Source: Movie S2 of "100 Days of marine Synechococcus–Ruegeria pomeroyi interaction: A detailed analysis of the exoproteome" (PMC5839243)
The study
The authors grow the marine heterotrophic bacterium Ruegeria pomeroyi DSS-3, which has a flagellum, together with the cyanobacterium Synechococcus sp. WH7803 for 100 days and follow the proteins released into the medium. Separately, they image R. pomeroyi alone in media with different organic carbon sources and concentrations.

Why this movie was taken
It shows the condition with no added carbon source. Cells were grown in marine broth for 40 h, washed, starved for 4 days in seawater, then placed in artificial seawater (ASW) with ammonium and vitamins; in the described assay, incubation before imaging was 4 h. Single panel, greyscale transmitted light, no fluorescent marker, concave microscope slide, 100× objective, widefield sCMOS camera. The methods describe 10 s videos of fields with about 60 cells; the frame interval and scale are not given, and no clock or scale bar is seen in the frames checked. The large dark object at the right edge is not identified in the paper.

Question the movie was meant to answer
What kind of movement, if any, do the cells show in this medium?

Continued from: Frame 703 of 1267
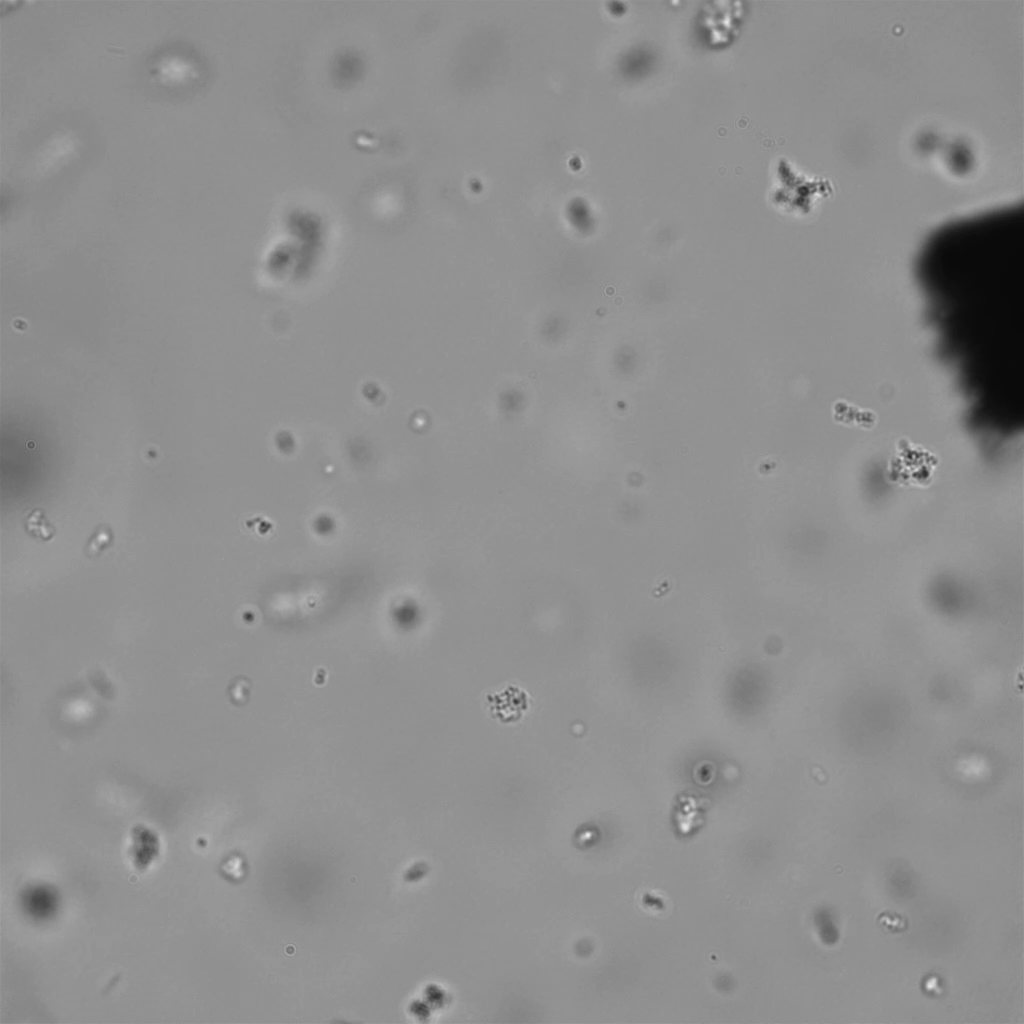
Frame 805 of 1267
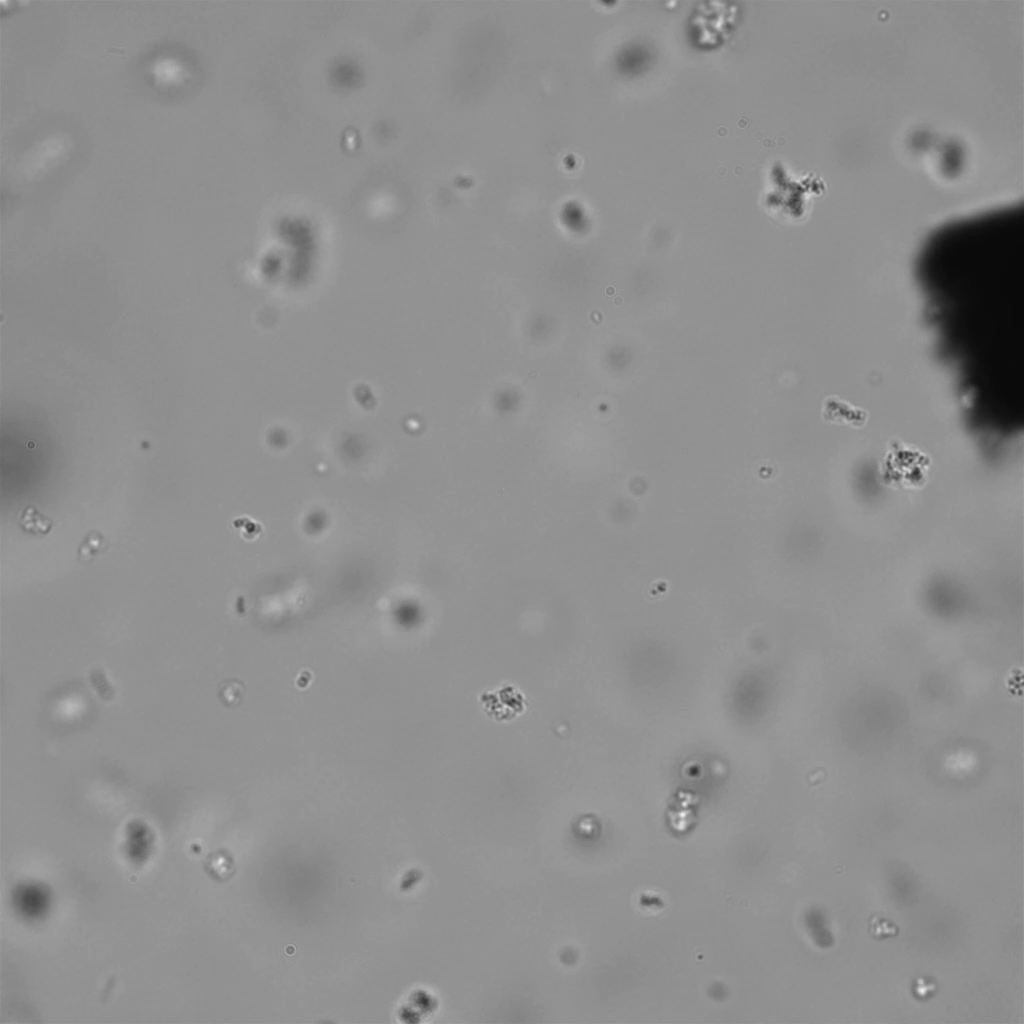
The starved cells still drift without swimming, and several again turn where a propelled cell would have run. Beside the pale blurred clump, a compact spot tips gradually into an upright rod, probably one cell or a pair rolling from end-on to side-on. It then stays upright for the rest of the interval, shifting in total by less than its length.

A small ring-like body far above the dark object deviates most, moving about two of its widths, with as much motion across the current as along it. Over roughly 0.8 s, if the movie lasts 10 s, that is far slower than typical bacterial swimming, so a large Brownian excursion or local flow probably explains it. A brighter body low in mid-field also moves across the drift, by less than its width.

The small spot that lagged beside the dark clump now moves about as far along the flow as the clump, making a temporary thermal offset likelier than persistently slower water.

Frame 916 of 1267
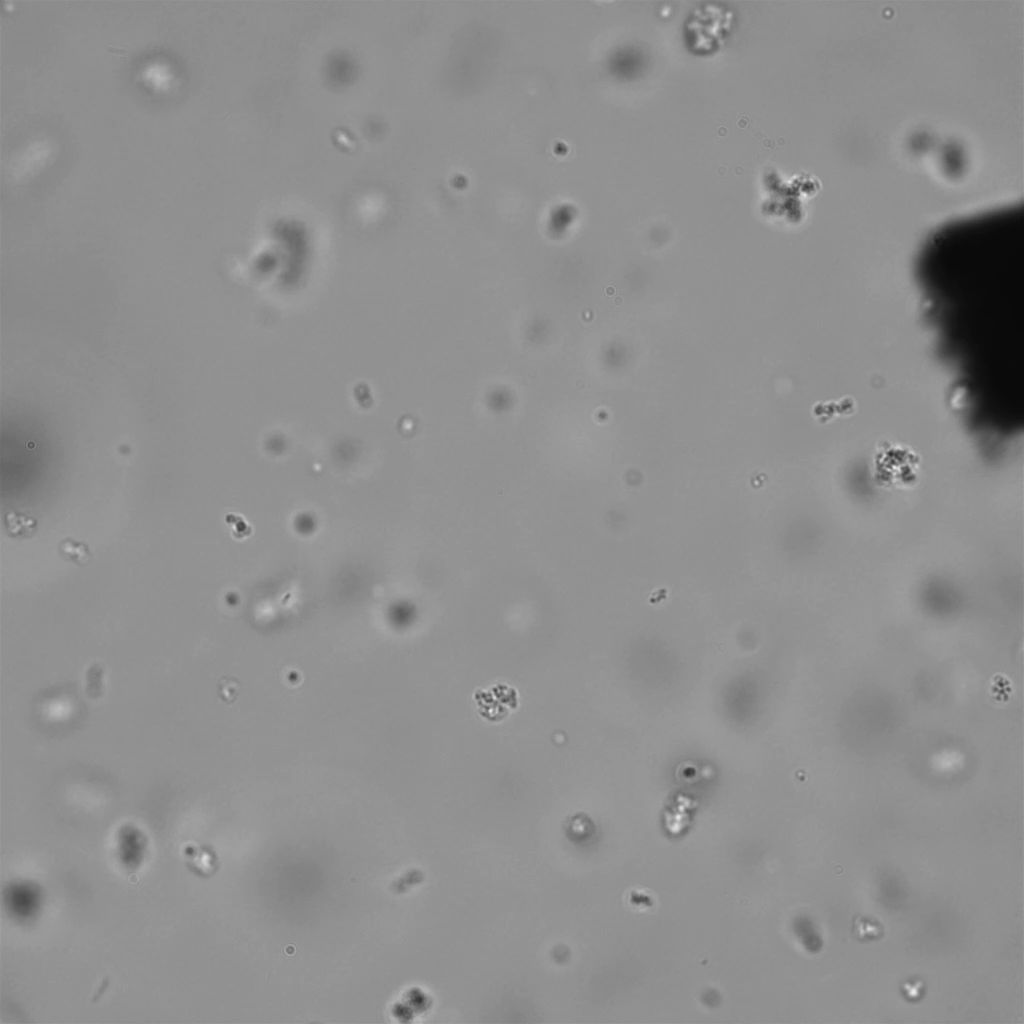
The starved cells still tumble and drift without swimming. The rod beside the pale blurred clump, which had tipped upright and stayed there, now shortens back to a compact spot. The two-lobed body below it does the same, and both shift by less than their own length. Turning up and then back down again fits random thermal rotation better than steady rolling by shear. Over the pale clump, a tiny rod comes into view upright and then tilts, but it stays with the clump.

The largest small-body displacement, about two body widths at the far side, follows the current. In mid-field, three small bodies, one of them three-lobed, barely follow the flow and slip across it by less than their width. Their similar direction suggests a slower local layer, though thermal motion could coincide by chance.

Lower down, a bright clump drifts toward a small spot until they nearly overlap; they may lie at different depths, so this does not show attachment.

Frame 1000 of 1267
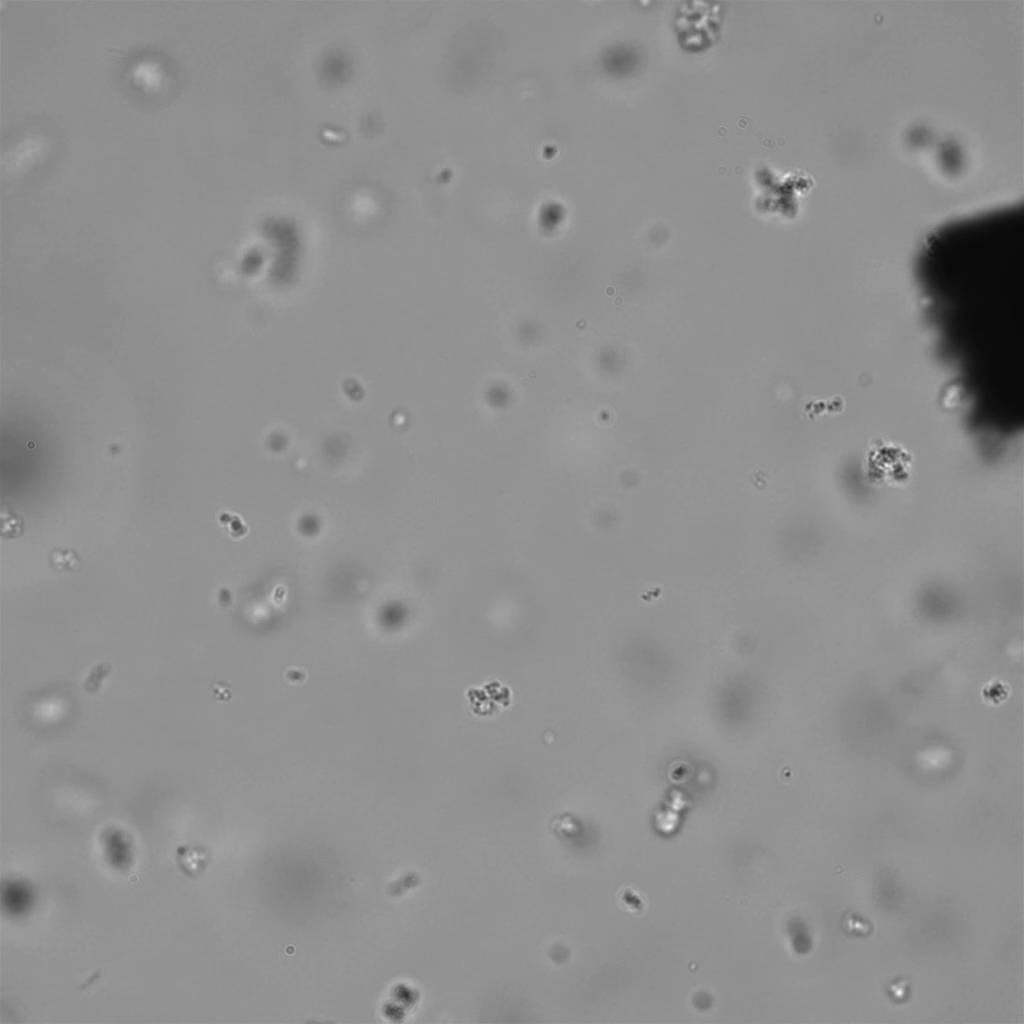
The starved cells again turn without being driven forward. The two-lobed body that had shortened to a compact spot tips over, lies level by mid-interval and stays level. Meanwhile it slips against the current by much less than its length. Now seen level, upright and end-on in turn, it is more likely undergoing random thermal rotation than powered turning. The tiny rod over the pale clump swivels both ways, briefly appearing almost round, and still travels with the clump, so its turns also produce no run.

The largest small-body steps, about one to two body widths, mostly follow the current. Two others, a mid-field spot and a blurred body, edge slightly against it, within the range of Brownian motion. Low in mid-field, a bright body slides off the blurred material it had overlapped, suggesting that they lay at different depths in unevenly moving water. If the movie lasts 10 s, this is about 0.7 s, so intermittent swimming remains possible.

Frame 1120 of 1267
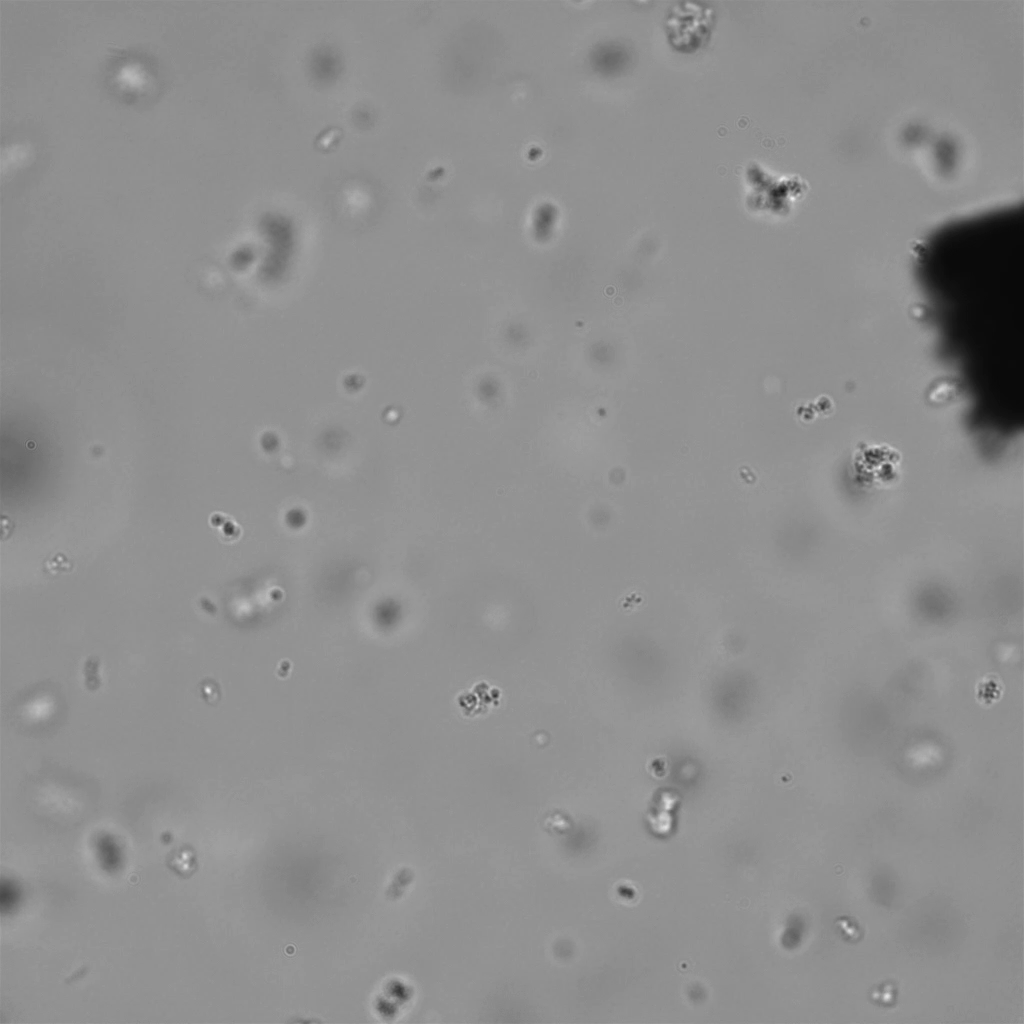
The starved cells still tumble and drift without swimming. The two-lobed body that had lain level rolls through an end-on spot by mid-interval, then tips nearly upright, shifting by less than its length. Taking a third orientation without moving off along its axis again favours random thermal rotation.

The tiny rod over the pale clump shortens to a spot and now hardly advances while the clump moves on. It therefore does not simply travel with the clump, as I had suggested, and the two probably lie at different depths.

Low on the far side, the small spot that a bright clump had drifted onto gradually parts from it again, gaining about its own width over roughly 0.9 s if the movie lasts 10 s. Because the spot was separate before the overlap, it is more likely a body at another depth in slightly faster water than a cell breaking loose, and it is too slow for typical flagellar escape.

Along the dark object's edge, several bodies come further into view. The object is probably a mask in the light path, so these are most simply drifting clumps leaving its shadow, not cells released from a surface.

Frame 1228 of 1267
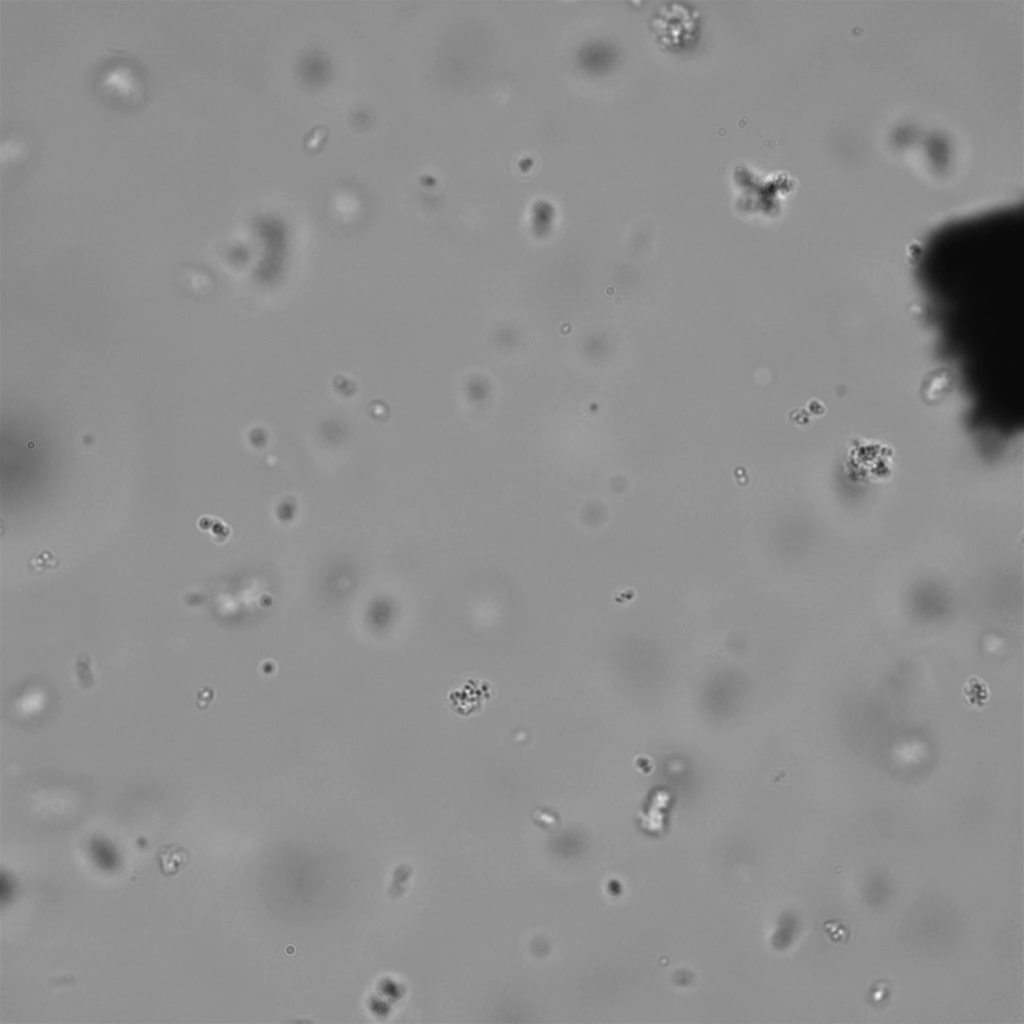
The starved cells still show no sustained swimming as the movie nears its end. The small body parting from the clump low on the far side moves furthest, about two of its widths with the current, gaining roughly another width on the clump. If the movie lasts 10 s, this took about 0.9 s. Such a modest lead fits faster local flow at another depth, and nothing suggests a flagellar escape.

The two-lobed body rolls end-on early and remains compact while drifting, whereas one below it opens into an upright pair. These opposite turns, again without runs, fit thermal rotation. The tiny rod over the pale clump once more advances about as far as the clump, so its earlier lag was temporary.

Bodies at the edge of the dark object seem to creep forward more slowly than most clumps, but they are still partly hidden by its shadow, so their true positions are uncertain and no drag or attachment can be inferred. Overall, motion is drift plus probable Brownian jitter; whether starvation stopped flagella or they were never built remains unresolved.

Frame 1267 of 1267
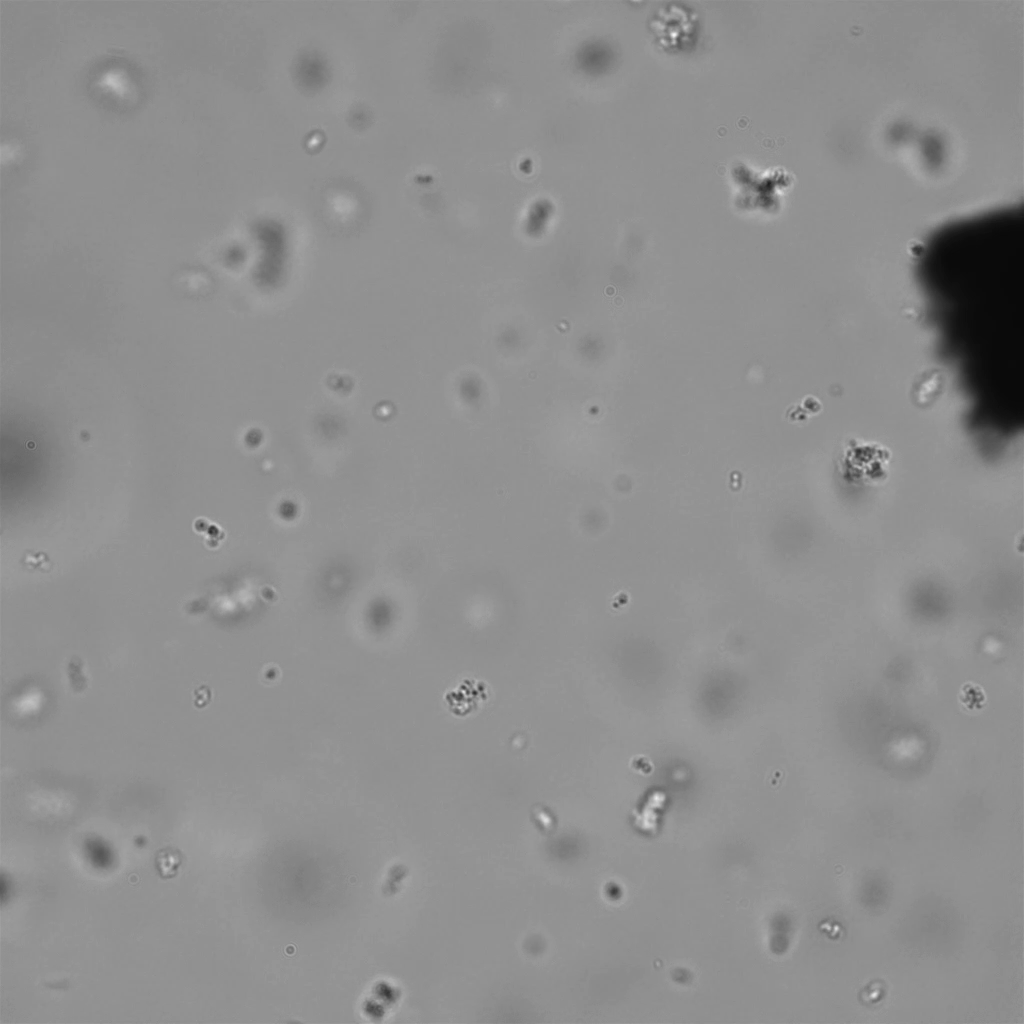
The starved cells end the movie drifting and tumbling, with no recognisable swimming. Over about 0.3 s, if the movie lasts 10 s, most clumps advance by a fraction of their width with the current. Meanwhile, the pair below the elongated group swings upright, and a compact body far above mid-field opens into a short level rod. Neither moves off along its axis, as expected from thermal rotation.

A few small bodies, including the one over the pale clump, edge against the drift by less than about their own width, within Brownian range.

The bright body beside the dark object is now almost clear of its shadow and advances further than most clumps, so nothing slows the flow there. Another at the upper corner is still partly hidden, so its small apparent movement does not show that it is held.

So this medium shows passive drift plus Brownian movement. Lack of carbon may explain it, by limiting motor energy or flagellum production, but without a fed control or flagellar label in the same recording this movie alone cannot test that.

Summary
R. pomeroyi* can swim by using ion flow to turn a flagellum, and respiration normally maintains the ion gradient. With no added carbon, starved cells must run on reserves or traces in the water. Throughout the movie (frames 1–1267, about 10 s if the described length applies), singles, small groups and clumps drifted the same way on a slow, slightly uneven current. By the end (frame 1267), many large clumps had moved about two of their own widths, and many much smaller bodies had covered a similar distance, roughly ten single-cell widths. Neighbours moved unequally while broad defocused shadows, probably material on the glass, stayed put, so the drift was not simple stage motion. On top of this, small bodies turned, changed focus and sometimes slipped slightly across or against the flow, as expected from Brownian motion. A two-lobed body passed through level, end-on and upright orientations between about frames 589 and 1120 (roughly 5–9 s) without moving off along its axis. Most groups kept their grouping as they tumbled. No sustained run was recognised at any point.

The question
In this medium the cells show slow passive drift with the fluid plus turning and jitter consistent with Brownian motion, and no recognisable swimming. The movie answers this clearly for sustained swimming. Frames 1, 295, 703, 1000 and 1267 show shared displacement of small and large bodies, while frames 589–1120 show turns without runs. Superimposing every third frame over the whole movie reveals no fast trail, whereas the same view of the companion movies (peptone, and *Synechococcus*-conditioned seawater) shows several cells running across the field. Very brief runs, or cells swimming far out of focus, could still be missed. The movie cannot explain the lack of swimming: cells may lack flagella, have idle ones, or be held in clumps. There is no scale or flagellar marker, and one movie per condition does not establish an effect of carbon.

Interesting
First, grape-like clumps, such as the one below mid-field, tumble without visibly dispersing. Their cells are probably bound by adhesive material, perhaps a sessile state kept during starvation, though washing could also have packed them. I am fairly sure of the cohesion, not its cause. Polysaccharide and DNA stains, enzyme treatment and unwashed controls would test it.

Second, many small bodies are two- to four-lobed and stay together as they turn. They could be unseparated daughters, perhaps from division during starvation, or cells adhering pole to pole. I am moderately sure that they are multicellular. Membrane and DNA stains, with time-lapse through starvation, would distinguish these.

Third, a few small cells in the peptone movie make smooth runs that leave the shared drift, at roughly one cell length per image, while its clumps, like those here, only drift. Here no cell does so at any time. Carbon may refuel motors or allow flagella to be built, as some marine bacteria lose both motility and flagella within a day of carbon starvation (PMC12137127). Against a simple rule, *R. pomeroyi* released more flagellar protein in nutrient-poor coculture with *Synechococcus*, which was read as starved cells searching for food (PMC4949626). I am fairly sure of the difference between these movies, but not of its cause. Replicate movies, flagellar staining and adding peptone to these same cells would test it.

